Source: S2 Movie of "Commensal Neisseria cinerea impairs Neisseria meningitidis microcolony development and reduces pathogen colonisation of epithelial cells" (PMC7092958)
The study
The authors examine how the commensal bacterium Neisseria cinerea interacts with human respiratory epithelial cells, and whether its presence affects the behaviour of the related pathogen Neisseria meningitidis on the cell surface. They use fluorescent bacteria, mutants, confocal and electron microscopy, and live imaging.

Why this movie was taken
It is part of the live-imaging description of N. cinerea on cells, and tests the role of type IV pili. A549 cells (grey, phase contrast) were infected with N. cinerea strain 346TΔpilE1/2, a mutant lacking type IV pili, expressing GFP (green = bacteria), at an MOI of 50. Bacteria were left on the cells for 1.5 h, unattached bacteria were washed off, fresh medium was added, and the cells were imaged at 37°C and 5% CO2. It is a single panel, a merge of phase contrast and fluorescence, with one frame every 10 min over about 16 h. No clock is printed. Scale bar 75 µm. Wild-type bacteria were filmed separately for comparison.

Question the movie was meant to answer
How are bacteria without type IV pili distributed and organised on the epithelial cells, and how does this change over time?

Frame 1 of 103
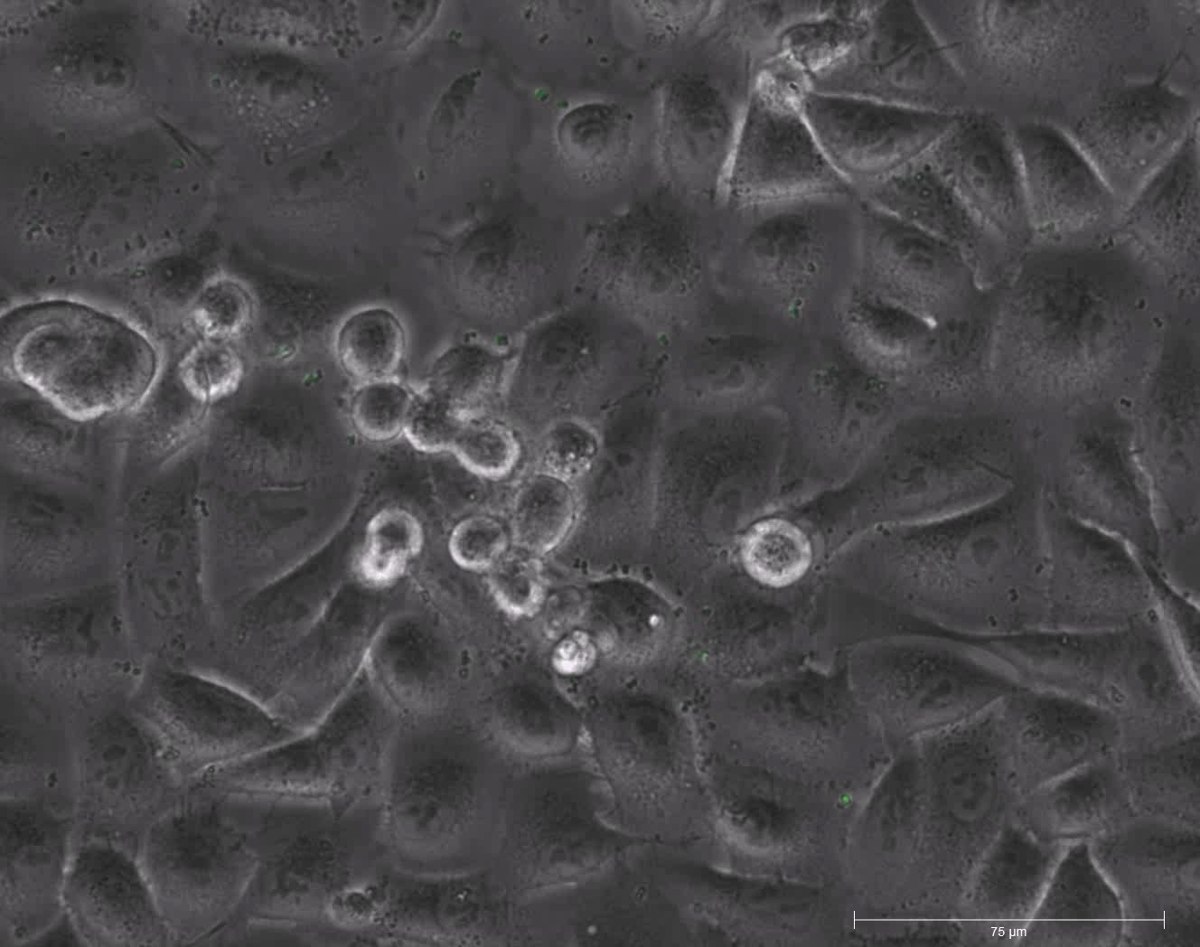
The A549 cells, a human alveolar carcinoma line, form a nearly confluent sheet that gives the commensal diplococcus *N. cinerea* a surface to colonise. In *Neisseria* generally, type IV pili are retractable filaments of the pilin PilE that help bacteria attach to host cells, pull on one another to form microcolonies, and move by twitching. This mutant lacks them, so the movie asks what remains: attachment through other surface molecules, and spread by growth and division alone.

After 1.5 h of contact and a wash, a sparse founding population has held on. Small dark dots, many paired like diplococci and some in loose groups, lie over the flat cells and along some cell margins, with no large, compact aggregate. Pili are therefore not strictly required to stay on these cells, though without the wild type here we cannot judge how much binding was lost. GFP is detectable in only a few spots; many of the other dots are probably bacteria with signal too weak to see, but some could be host granules or debris.

Most epithelial cells are spread, with visible nuclei. A central cluster is rounded and phase-bright: the smooth spheres may be mitotic or loosely attached, while the granular, blebbed ones are probably dying. One frame cannot attribute this to the bacteria.

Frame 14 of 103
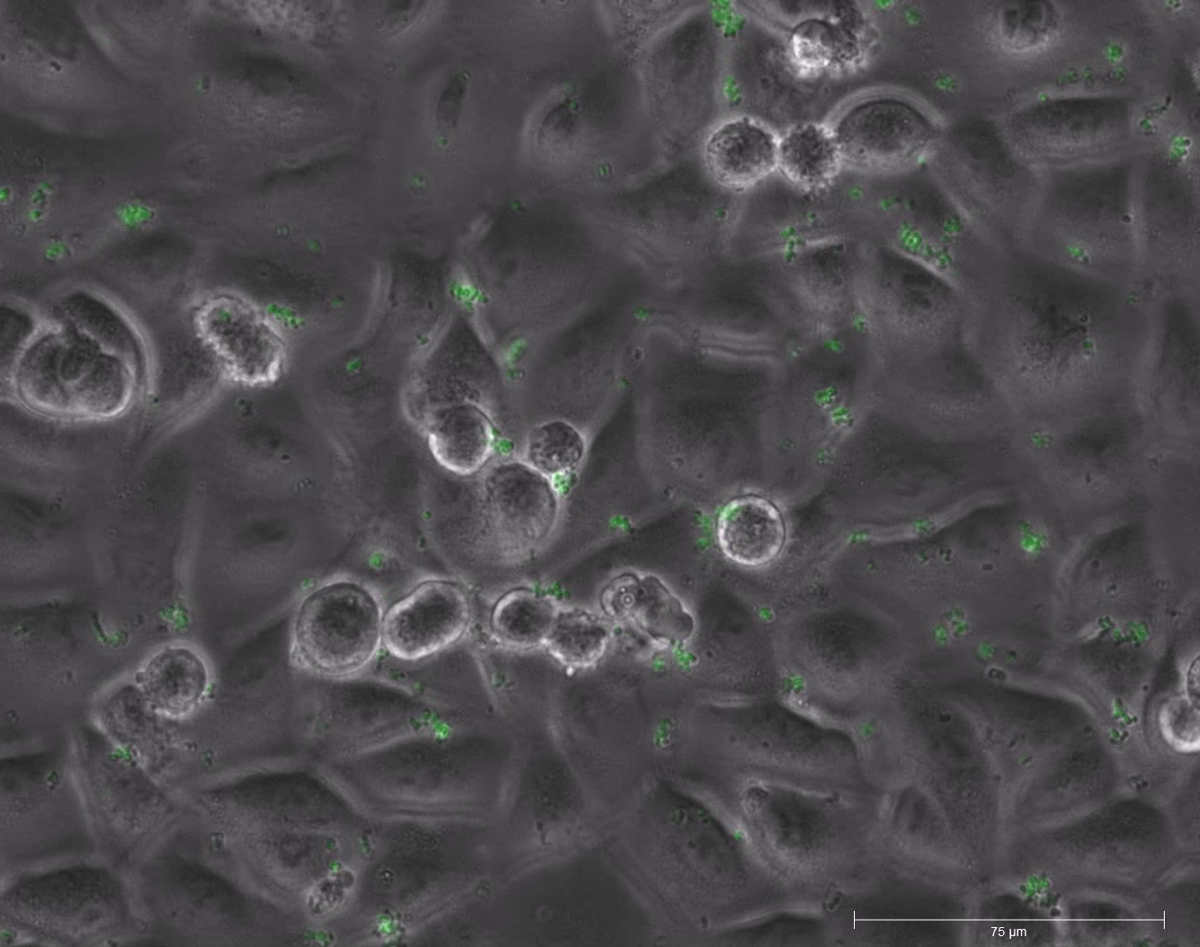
The founding bacteria are multiplying where they sit. Over about 130 min, scattered GFP-positive foci have become many small, loose clusters of a few to perhaps a dozen or more cocci. Beside the granular rounded cell toward one edge of the cluster, and near the tapered cells below it, individual groups enlarge in place from frame to frame. Two to three divisions would probably suffice, so the clusters may be largely clonal: without pili to pull cells together, daughters simply stay near their parents. Chance regrouping remains possible, and part of the rise in GFP may reflect better focus or stronger signal. The clusters stay small and widely dispersed over the sheet.

The epithelium is still proliferating. Two cells that rounded up, one in the upper sheet and one at the lower left, each split into paired daughters, and an elongated cell beside the bright rounded one has just rounded up, probably entering mitosis. Rounding here is therefore not simply damage, although a few cells remain blebbed and granular.

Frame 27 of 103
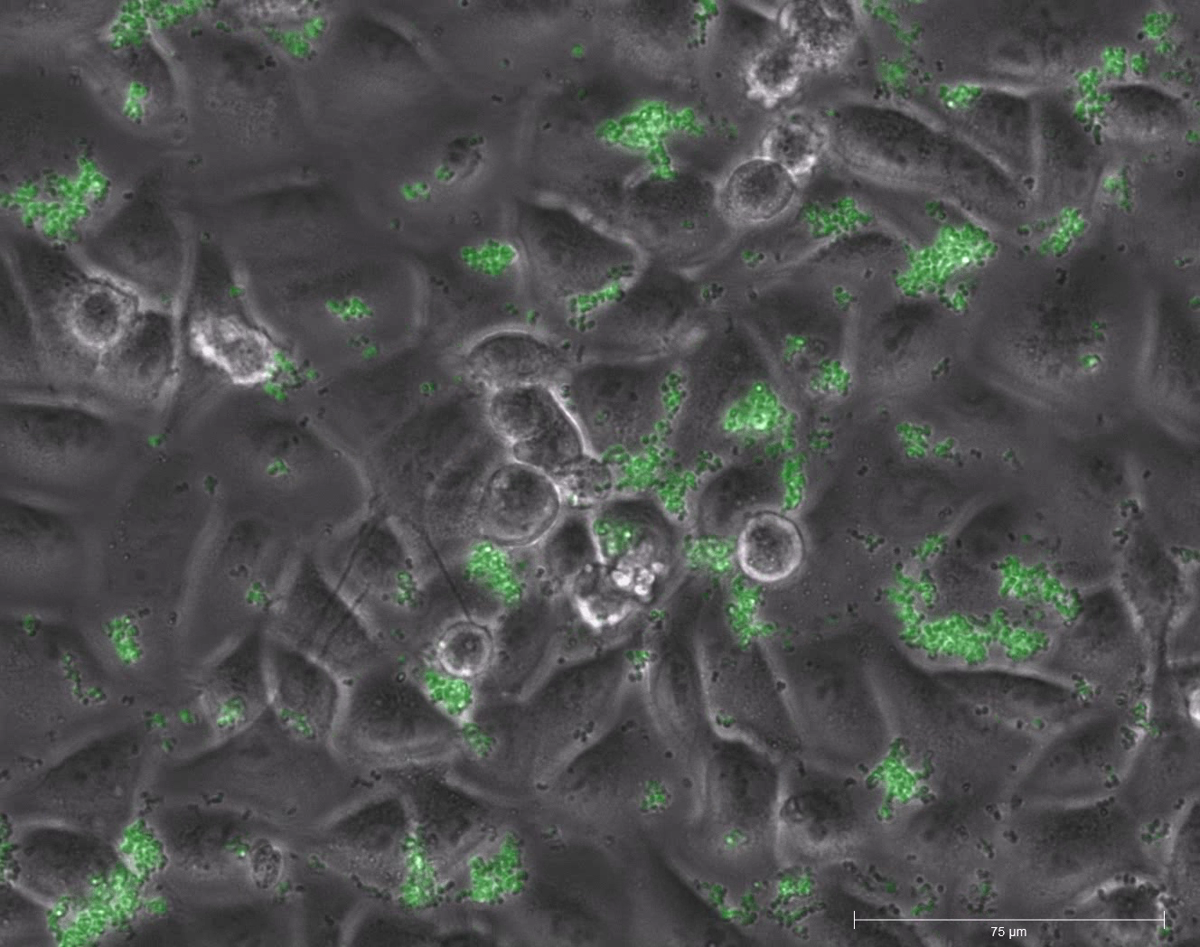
The pilus-less bacteria are still growing outward from where they settled, and over about 130 min their small clusters have become flat patches of dozens to perhaps a few hundred cocci. Enlargement is progressive, consistent with roughly three more doublings. The patches have ragged edges and individually resolvable cocci, as expected if daughters push sideways rather than being pulled into compact balls. Neighbouring groups now meet: to the right of the central cells, separate foci have expanded into a horseshoe, its shape perhaps set by founder positions or movement of the host cells beneath. Wide areas between patches hold only scattered, mostly GFP-dim diplococci, so spread remains local.

The epithelium keeps turning over. A large rounded cell at the left of the central row divided, and its daughters flattened. A blebbed cell at the row's other end shrank and became granular, suggesting death, while most of the sheet stays attached. The smooth round cell nearby has stayed rounded without dividing, so it may be arrested or poorly attached.

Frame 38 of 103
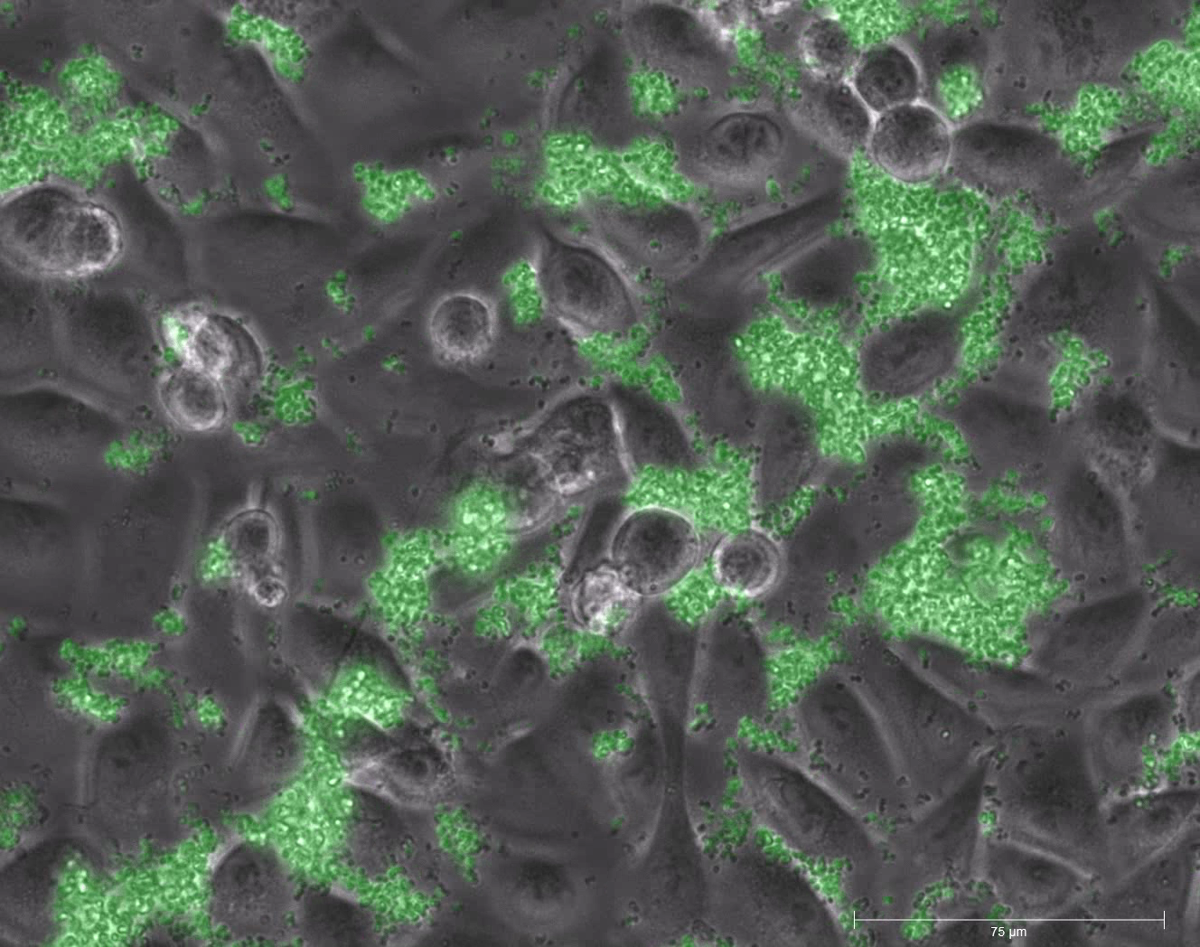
The pilus-less bacteria have gone from separate patches to partly joined sheets. Over about 110 min the GFP-positive area rises perhaps threefold, and neighbouring patches fuse: the horseshoe fills in almost completely, two foci above the central round cells become one mat, and a broken chain forms at the lower left. Area probably underestimates division now, because the blurred, bright patch beside the central cluster may be piled up or lifted out of focus.

Host movement also shapes the pattern. Some patches shift with the cells around them, so fusion is not purely outward growth; without pili, passive transport is the likelier explanation. Mats wrap around several dark, thick cell bodies, such as the oval cell beside the merged mat, perhaps following lower ground or gaps between cells.

The epithelium remains dynamic: cells newly round up beside the persistent round one and near the upper mat, possibly for mitosis. Blebbed, granular cells persist, some with bacteria on or beside them, but most A549 cells stay spread, so extensive colonisation has not yet caused widespread detachment.

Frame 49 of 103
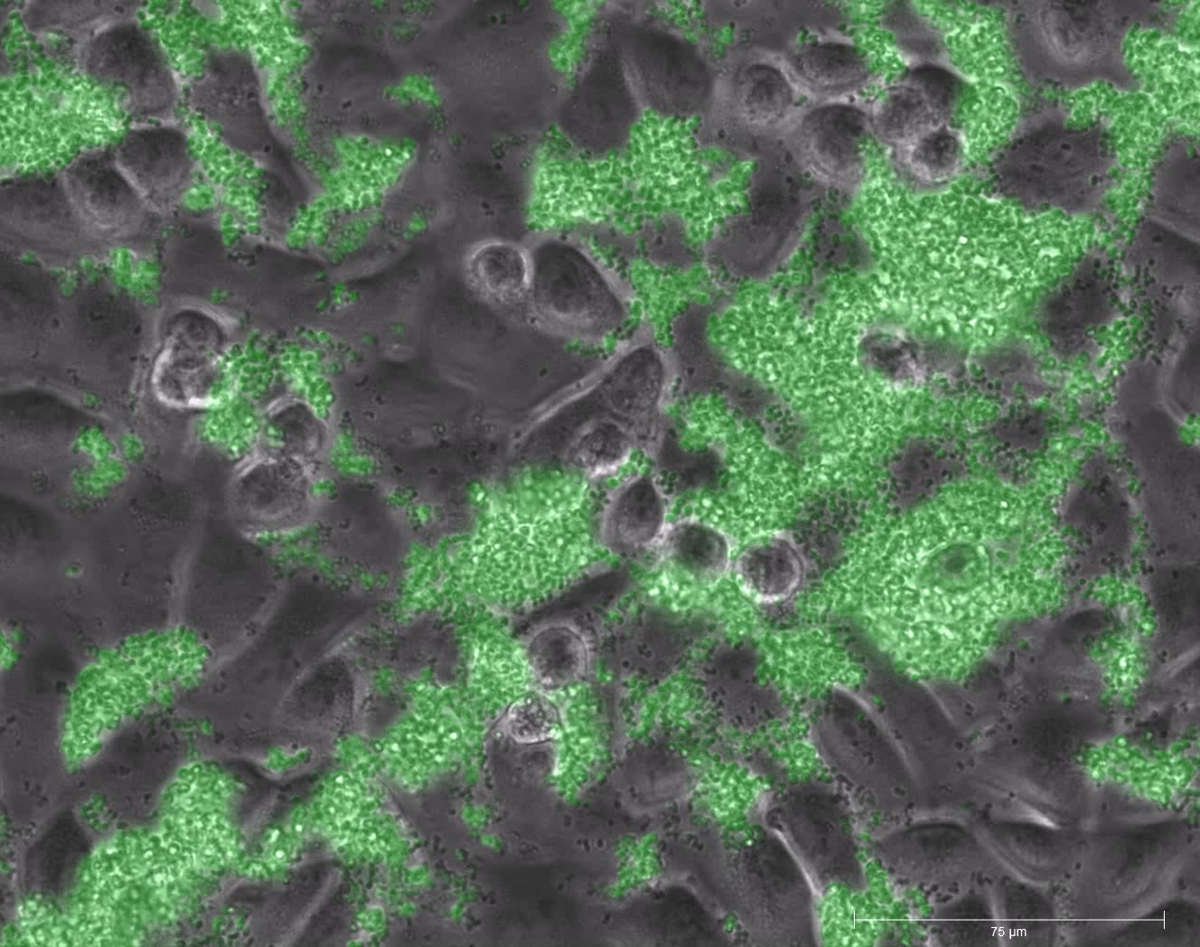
The pilus-less colonies are joining into a connected mat. On the right, the former horseshoe, the merged mat and neighbouring patches have grown into one broad sheet, although a seam of GFP-dim cocci over dark host bodies still partly divides it. The band beside the central round cells widens, then links with the mats below it. GFP-positive area grows about 1.7-fold in 110 min, about half the fold gain of the previous 110 min; piling up or lost space at fused fronts could explain this without slower division. The lower patches also shift and bend as adjacent A549 cells move, so host motility helps bring colonies together.

Coverage remains uneven: much of the left sheet carries only scattered cocci, and dark host bodies stand out as islands in the mat, some dotted with GFP-dim bacteria.

The epithelium still divides amid this load. The larger smooth round cell in the central row and one by the upper mat each split early on, and a cell at the edge of the lower-left mat rounds and appears within 10 min as two domes partly hidden by bacteria, so contact with a mat does not block division. The smaller central cell stays round. The oval cell enclosed by the mat rounds up, then becomes small and irregular, through either division or death.

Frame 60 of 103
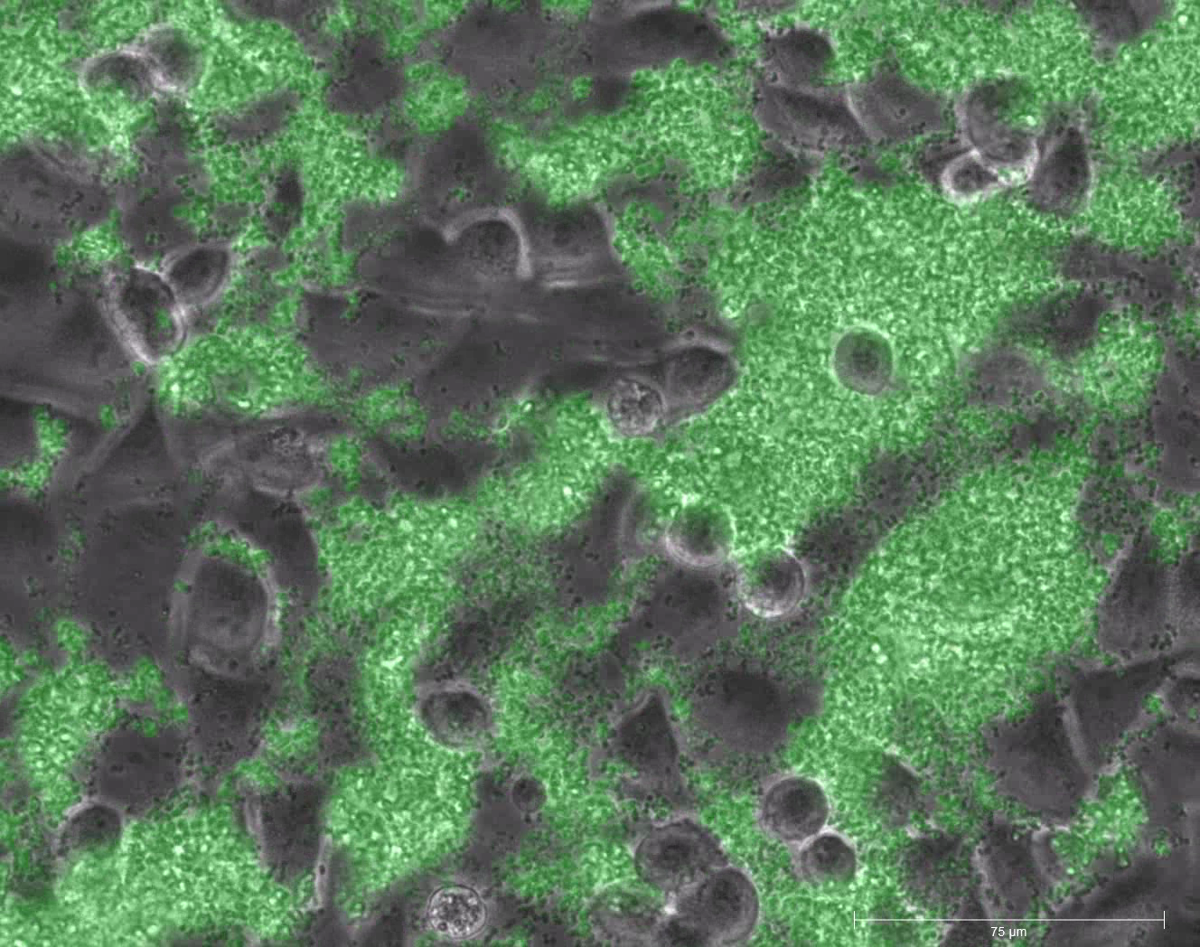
The pilus-less bacteria keep filling open ground, and their mats now cover roughly half the field. The gain is about 1.4-fold in 110 min, well below the early pace; crowding or upward growth, hidden in this flat view, could explain it. The lower-left patches and the central band fuse into a branching network. The flat cells left of the upper mat stay nearly bare, so expansion remains local.

Joining is reversible: the GFP-dim seam between the two large right-hand mats is partly bridged at first, then widens over the next 40–50 min and persists. Dark host cell bodies lie along it, so a host cell shifting or thickening beneath probably parts the mats, suggesting weak cohesion.

Under this load, A549 cells still divide: two large rounded cells near the lower edge and one at the upper left split into pairs. A granular, probably dying cell is carried about 50 µm downward. The irregular mat-enclosed body becomes a smooth round cell, smaller than before it rounded, and for a few frames a second, bacteria-covered outline lies against it, so division now looks likelier than disintegration.

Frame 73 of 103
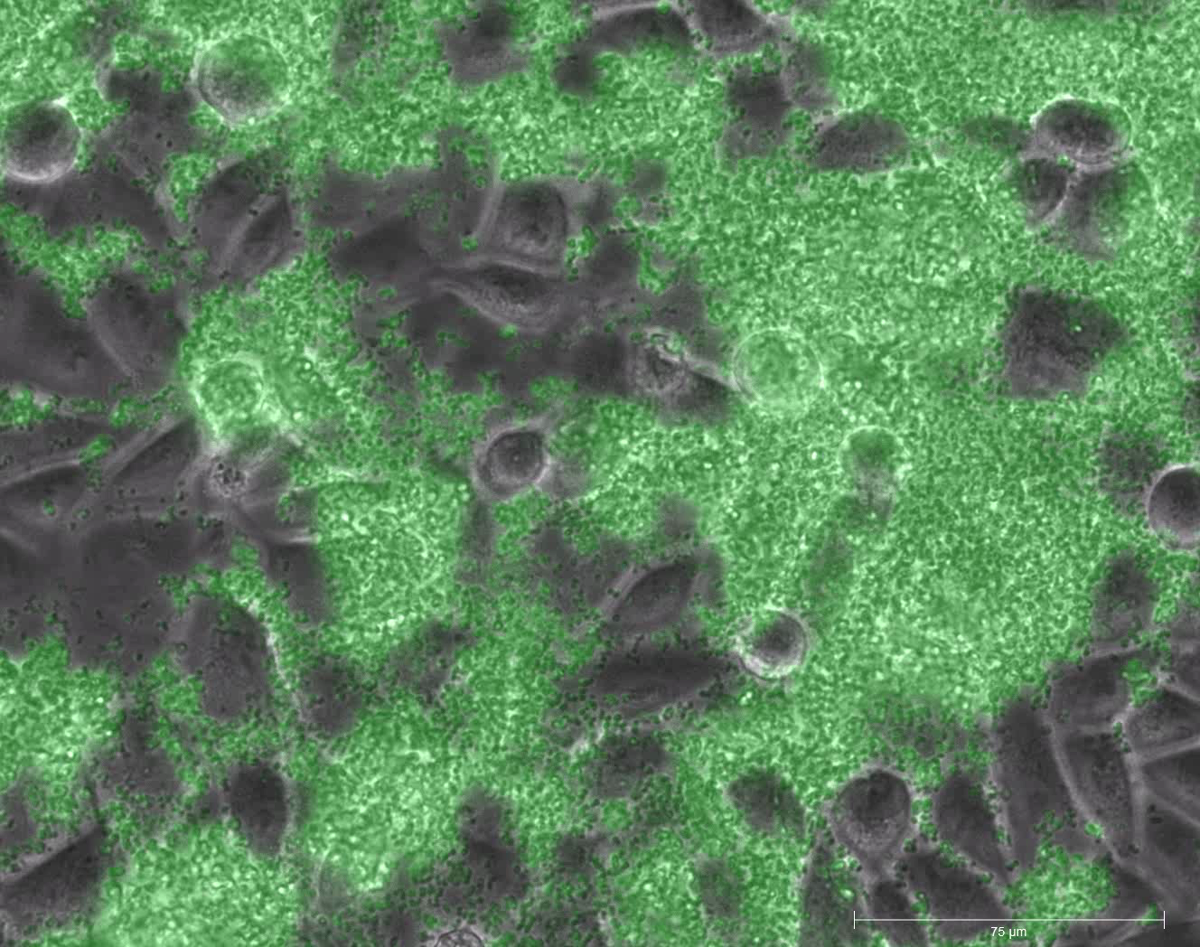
The pilus-less bacteria keep closing the remaining gaps, and GFP-positive mat now covers roughly two-thirds of the field. The dim seam between the two large right-hand mats fills in within about 70 min, through ingrowth, host-cell movement or both. The bare island of flat cells left of the upper mat is now dotted with small clusters and eroded from its edges, while cells at the far left and lower right remain largely open. Expansion is still mainly local.

A549 cells also lie beneath the mat and can divide there. A mat-covered cell on the left domes up and rounds while carrying bacteria, then appears as two smaller adjoining outlines, probably daughters, of which one stays round. A dark cell body in the former seam rounds under the bacteria and, within about an hour, turns irregular and then two-lobed, probably dividing too. Mats therefore do not simply fill gaps between cells. Other covered round outlines, one within the right-hand mat and one at the upper left, are still single, so entry into mitosis or loosening from the substrate could explain them. Elsewhere, several rounded cells have flattened again, so much of the epithelium remains adherent and motile.

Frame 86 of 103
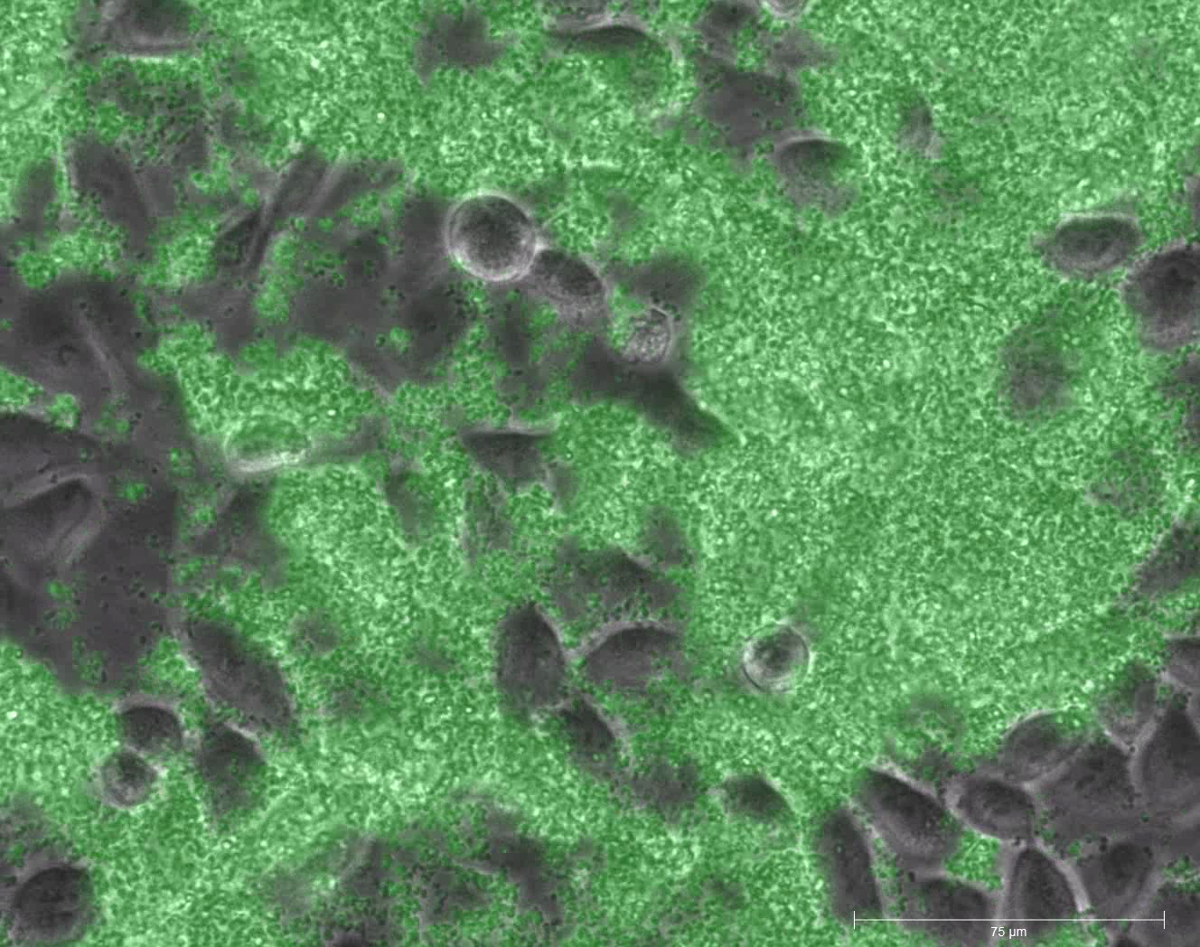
The A549 cells are still dividing beneath the bacterial load. The covered cell at the upper left and the one inside the large right-hand mat each split into two round outlines within about 40 min, so the rounding I left open was mitosis in at least these two. Their outlines then fade into the lawn, probably as the daughters flatten under it. A less covered cell at the lower left also rounds up and divides. In the central bare island, two flat cells retract and round; the larger stays round, perhaps in mitosis, while the smaller elongates again.

The pilus-less bacteria now cover roughly three-quarters of the field, a modest gain over 130 min. Most of it is infilling: the island fragments as clusters enlarge across it, and the dark cell on the right becomes veiled by bacteria. Less open ground probably limits the gain, though slower division is possible. The lawn remains even, without compact aggregates, while the far-left and lower-right cells stay sparsely colonised.

